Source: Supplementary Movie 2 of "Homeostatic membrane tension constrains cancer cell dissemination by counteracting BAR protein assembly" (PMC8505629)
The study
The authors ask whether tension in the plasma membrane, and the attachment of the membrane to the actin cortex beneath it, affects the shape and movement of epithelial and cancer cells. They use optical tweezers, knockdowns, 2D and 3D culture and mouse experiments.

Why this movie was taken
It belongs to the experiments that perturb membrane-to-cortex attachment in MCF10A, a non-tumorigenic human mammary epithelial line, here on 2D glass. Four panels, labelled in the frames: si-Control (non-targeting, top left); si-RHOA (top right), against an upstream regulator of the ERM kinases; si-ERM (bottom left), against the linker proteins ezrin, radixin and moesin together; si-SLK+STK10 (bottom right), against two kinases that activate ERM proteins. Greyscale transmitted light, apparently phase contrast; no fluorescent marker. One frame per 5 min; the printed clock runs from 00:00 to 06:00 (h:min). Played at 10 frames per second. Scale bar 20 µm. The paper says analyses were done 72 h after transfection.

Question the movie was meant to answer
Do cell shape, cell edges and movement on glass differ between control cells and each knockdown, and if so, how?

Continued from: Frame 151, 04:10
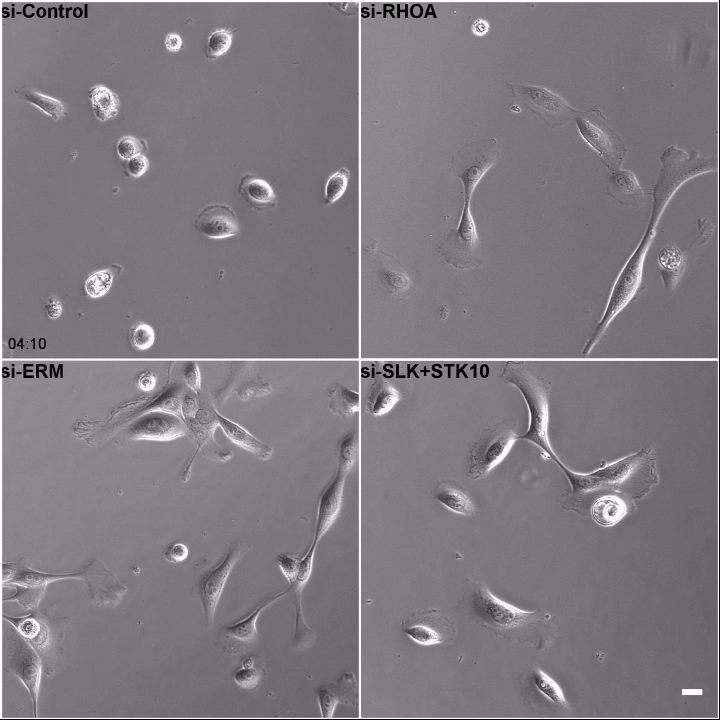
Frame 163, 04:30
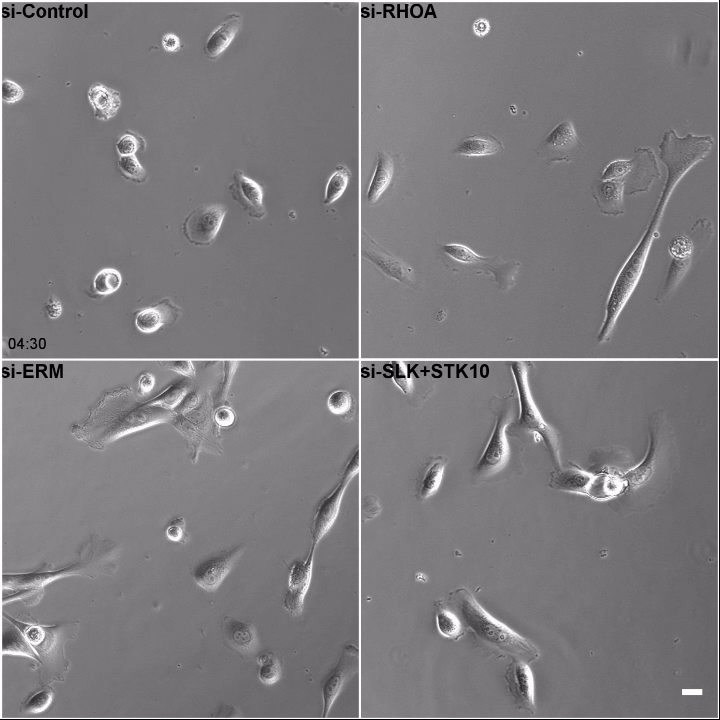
The RHOA-depleted long process finally releases its far arm. The arm reached out of view at 04:10, but by 04:30 the cell ends in the former side sheet, so that protrusion outlived the anchor. The dumbbell parts between 04:15 and 04:20; both cells recoil, then elongate within ten minutes. The trio's top cell also detaches and shortens, while the middle cell spreads a fan. Tension and re-spreading therefore persist with RHOA reduced, though residual protein may contribute.

The SLK+STK10-depleted strut loses its side neighbour by 04:15 and pulls straight, but that neighbour protrudes back and touches it again by 04:30. The released contact probably freed edge for protrusion. A cluster cell spreads a fan, then withdraws it within five minutes, and the vacuolated cell wedges between its neighbours.

With si-ERM, the strand below the column breaks by 04:15 and its cell flattens into a disc. A spindle on the cluster becomes a sphere by 04:30: recoil or mitotic entry.

A control spindle shortens as it moves off, and one round control extends a lamella.

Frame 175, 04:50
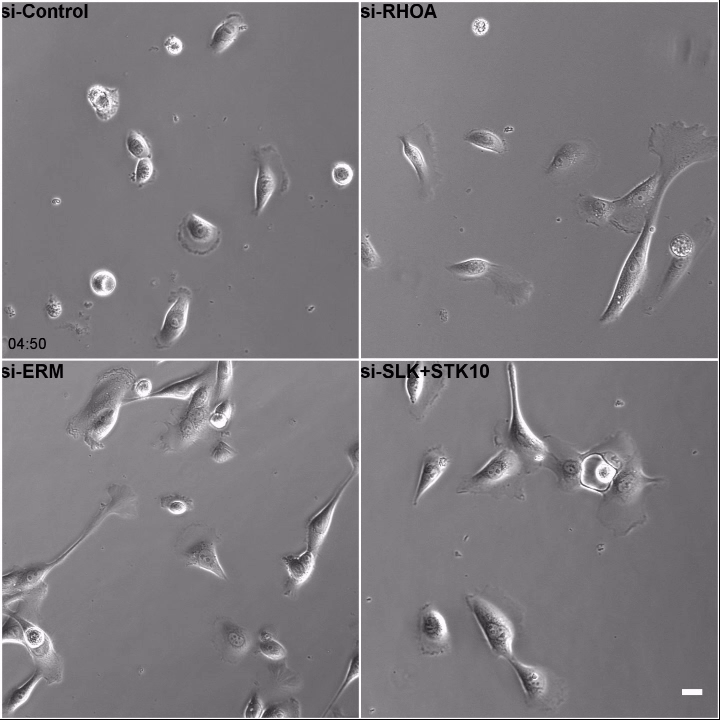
The SLK+STK10-depleted cluster redistributes its spread area. The outer cell gives up its long curved process by 04:45 and, with its neighbours, flattens around the vacuolated cell, which now has a bright polygonal outline; this may be a large vacuole or a gap between cells. The strut's side neighbour widens onto it. Below, one cell leaves the broad cell and spreads a lamella, while the remaining pair stretch their contact into a neck.

The si-ERM fan cell draws away from its cluster, pulling the contact into a fine strand. The nearby sphere becomes two-lobed by 04:45, possibly dividing, though blebbing or respreading remains possible. A long process loses its fan by 04:40 and rebuilds it within ten minutes.

In si-RHOA, the long cell's former side sheet broadens as its opposite end shortens, so it now probably acts as a front.

One control rounds completely; others elongate or build crescent lamellae, again overlapping with knockdown shapes.

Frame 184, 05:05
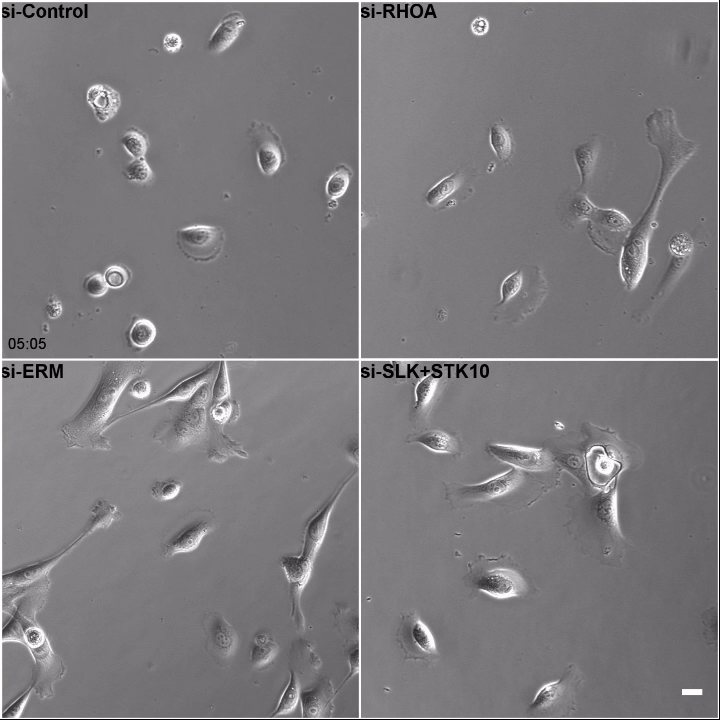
Long rears and contacts are failing faster than cells rebuild their fronts. In the SLK+STK10-depleted cluster, the strut cell's long process recoils fully by 04:55. The thickened body then swings round and extends a lamella on its freed side by 05:05. The lower pair's neck also parts by 04:55; the upper cell absorbs its pointed tail by 05:00 while keeping its front. Stored tension and actomyosin probably power these recoils, whereas re-spreading needs new actin growth and adhesion.

In si-RHOA, one cell releases its rear between 04:55 and 05:00, and its body jumps roughly 40 µm into the lamella, which re-expands as a half-moon. The long cell shortens from its old end, supporting a polarity switch, although its new front narrows.

With si-ERM, a triangular cell drops its tail and spreads, while the long process's fan shrinks.

Controls behave similarly: one spindle retracts and rounds fully, and another sphere becomes a doublet by 05:00, probably by division.

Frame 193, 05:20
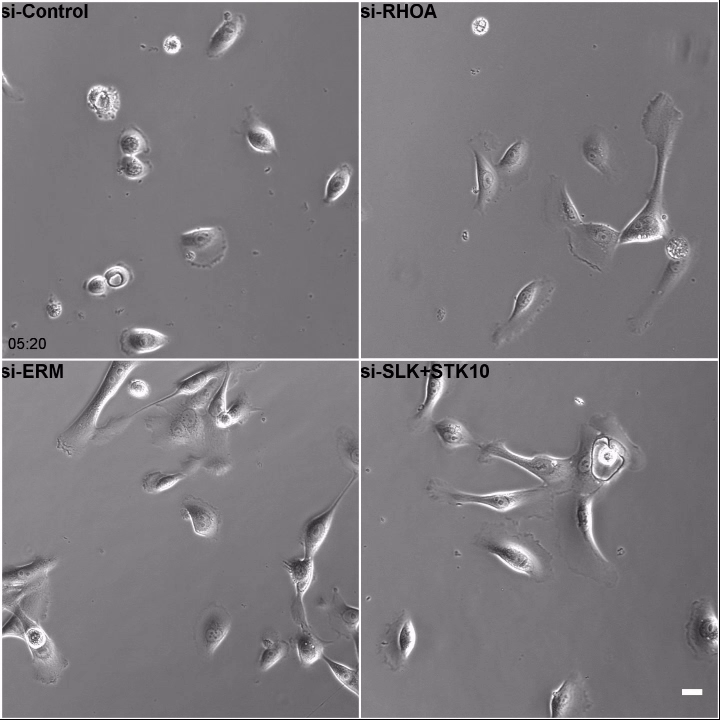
The SLK+STK10-depleted cells rebuild long protrusions within minutes of recoiling. One thick cluster cell pushes out a fan-tipped process by 05:10, and by 05:20 it reaches the cell outside the cluster. Its neighbour narrows into a spindle with a small terminal fan, while the lower cell thins to a curved body bordering a broad sheet. Actin growth probably drives the fans, with contraction and substrate anchorage shaping the narrow, concave bodies behind.

The si-ERM long process loses its fan, then pulls back roughly 65 µm over 15 minutes. This slower retraction suggests adhesions releasing in stages. A triangular cell becomes a half-moon, and the column's lower end rejoins a cell below it.

In si-RHOA, the long cell draws its old end up about 45 µm while its front persists, strengthening the polarity-switch reading. The trio's top cell detaches, while two previously separate cells meet.

A fully rounded control re-spreads without dividing, so rounding alone does not indicate mitosis.

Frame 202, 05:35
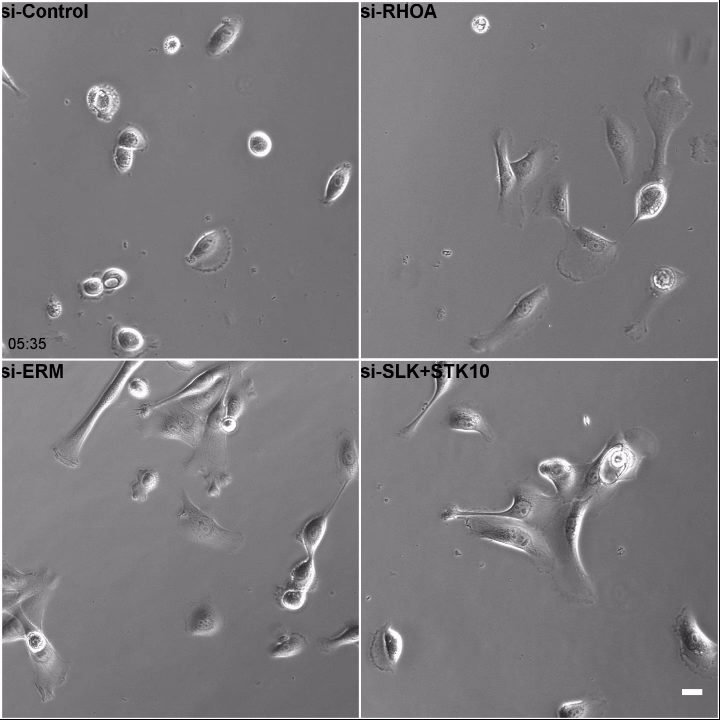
Contact between SLK+STK10-depleted cells did not hold: the process and the outside cell part by 05:25, and the outside cell briefly compacts. Contact repulsion or a failed weak junction could explain this. The process keeps its length until its tip releases, then recoils about 45 µm between 05:25 and 05:30 and curls into a thick lobe. Its neighbour's terminal fan shrinks to a knob on an anchored stalk while the body moves into the cluster, so that protrusion now behaves as a tail. The lower cell spreads to meet the cluster.

In si-RHOA, the long cell breaks from its neighbour by 05:30 and its body thickens and advances behind a persisting fan, further supporting the polarity switch.

With si-ERM, the cell below the column rounds by 05:25 and is drawn about 45 µm upward as its link shortens, probably by contraction. A nearby half-moon spreads into a thin, angular sheet.

Two controls round up by 05:25 and stay thick; either recoil or mitotic entry fits.

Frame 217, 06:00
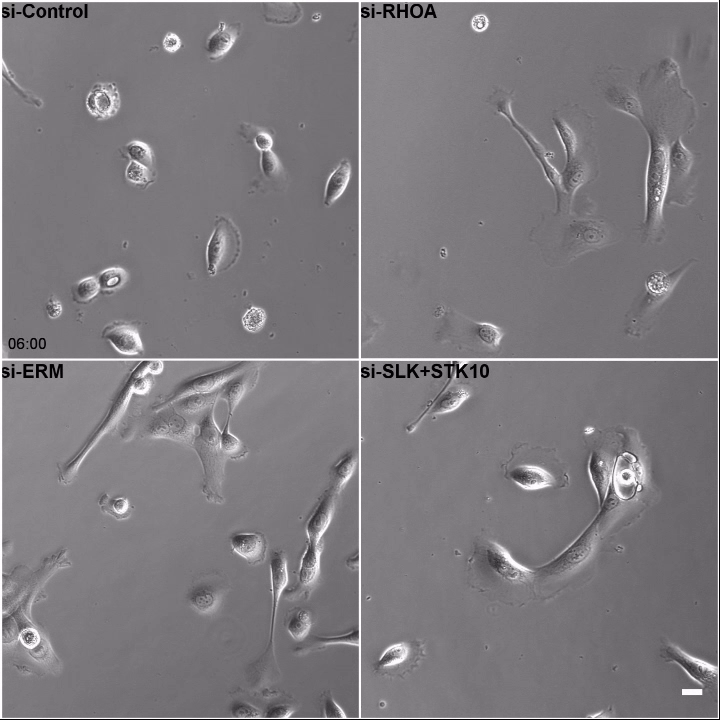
The SLK+STK10-depleted cluster stretches open again. The stalked cell gives up its anchored knob by 05:50 and pushes a fan away from its lower neighbour; their contact thins to a strand that parts by 06:00, leaving the cell compact inside a broad lamella. The lower cells hold on as a taut, concave arc, showing that some contacts sustain the load.

With si-ERM, the angular sheet draws back to a compact cell by 05:55, and a cell leaves the column's lower end, drawing out a roughly 100 µm process with a terminal fan. In si-RHOA, the long cell stretches at both ends, so its polarity switch was less settled than I said.

One rounded control divides by 05:45 and its still-linked daughters spread; the other re-flattens undivided.

Over six hours, all conditions protrude, recoil and migrate, but isolated cells travel further in two knockdowns. Median net displacement in 30 min is about 31–33 µm with SLK+STK10 depleted and 23–32 µm in si-RHOA, against 16–20 µm in spreading controls; si-ERM overlaps controls at 17–25 µm. Knockdown cells also form more long, tension-bearing processes. Weaker attachment probably favours spreading, but slower rear retraction could lengthen cells too: inhibiting SLK and STK10 in endothelial cells leaves extended processes that often fail to retract (PMC11378911). Density and adhesion remain confounders.

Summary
MCF10A cells spread when growing actin pushes their membrane outward and adhesions hold it. Contraction and elastic tension pull the edge back. ERM proteins, activated through RHOA and SLK/STK10, tie membrane to cortex and, from other work, can restrain protrusion. The knockdown state was established before filming: at 00:00 controls are mostly compact, while many knockdown cells carry broad lamellae or long processes. Knockdown cells then repeatedly pull apart, recoil and re-spread. SLK+STK10-depleted cells break a link by 00:15 and re-spread by 00:40; their chain fails by 02:25, and by 06:00 a regrouped cluster is stretched into an arc. In si-RHOA, a process anchored from the start releases by 04:30 and its side sheet becomes a probable front, less clearly by 06:00. With si-ERM, one tail tip is drawn in, holds for about 45 min, slides from 03:00 and snaps forward about 70 µm by 03:45. Recoils often finish within one 5-minute interval; re-spreading usually takes longer. Controls also migrate, repolarise and divide, with smaller excursions.

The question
The movie answers this in large part, for one field per condition. Shape and edges differ: all three knockdowns more often show broad, thin, ragged lamellae and long, tension-bearing processes (00:00, 01:50, 03:20, 06:00), whereas controls are more compact. The overlap is real, because some controls form half-moons or spindles (04:50). Movement differs for two knockdowns. Isolated cells shift by a median of about 31–33 µm in 30 min with SLK+STK10 depleted and 23–32 µm in si-RHOA, against 16–20 µm in spreading controls; si-ERM, at 17–25 µm, overlaps controls. Dead-looking or floating bodies shift by about 1.5 µm. Each figure rests on about 12–21 track segments, and cells in clusters, where many si-ERM cells sit, could not be included. Controls often circle: one wanders for hours and ends near its start. The movie shows neither attachment nor ERM activity, so the cause is not demonstrated. Easier protrusion is one explanation; weaker rear retraction is another. SLK/STK10 inhibition elongates endothelial cells and impairs Rho-driven contraction (PMC11378911), whereas cells lacking both kinases elsewhere had more active RhoA (PMC10830128). Fast recoils here argue against a complete loss of contraction. Reduced ERM function in zebrafish progenitors favours blebs over lamellipodia (PMC2994655); on glass, these cells mainly make lamellae, so substrate probably matters.

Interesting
1. An si-ERM cell rounds by 03:10, divides by 03:25 and its daughters flatten by 03:40; a si-RHOA sphere also pinches into two similar lobes by 00:05, probably dividing. ERM activation stiffens mitotic fly cells, though ezrin silencing only slightly lowers cortical tension in mammalian cells (PMC7423972), and RHOA builds the cleavage furrow, so residual protein or other cortical forces may suffice. The si-ERM division is convincing, but each is one cell. Test: film many divisions with quantified knockdown, measuring roundness, cortical stiffness and furrow speed.

2. A control cell holds a large vacuole from 00:00, becomes a sphere by 04:35 and a doublet by 05:00, with the vacuole in one partner only. A granular body touching it is gone by 03:20; whether it detached or was engulfed is unclear. Unequal inheritance is possible; so is a cell-in-cell structure. SLK+STK10-depleted cells also surround a round, vacuolated cell whose bright-edged cavity widens from 04:15. Confidence is low. Test: label membranes, nuclei and lysosomes in two mixed populations, with confocal imaging.

3. The RHOA-depleted process grows a side sheet from about 01:30 that outlasts its anchor. Locally reduced contractility or attachment may allow a front to start along a shaft. The sheet is clear; its cause is a guess, and a hidden cell remains possible although no nucleus shows. Test: image nuclei, Rac activity and myosin, then rescue with RHOA or an artificial membrane-cortex linker.

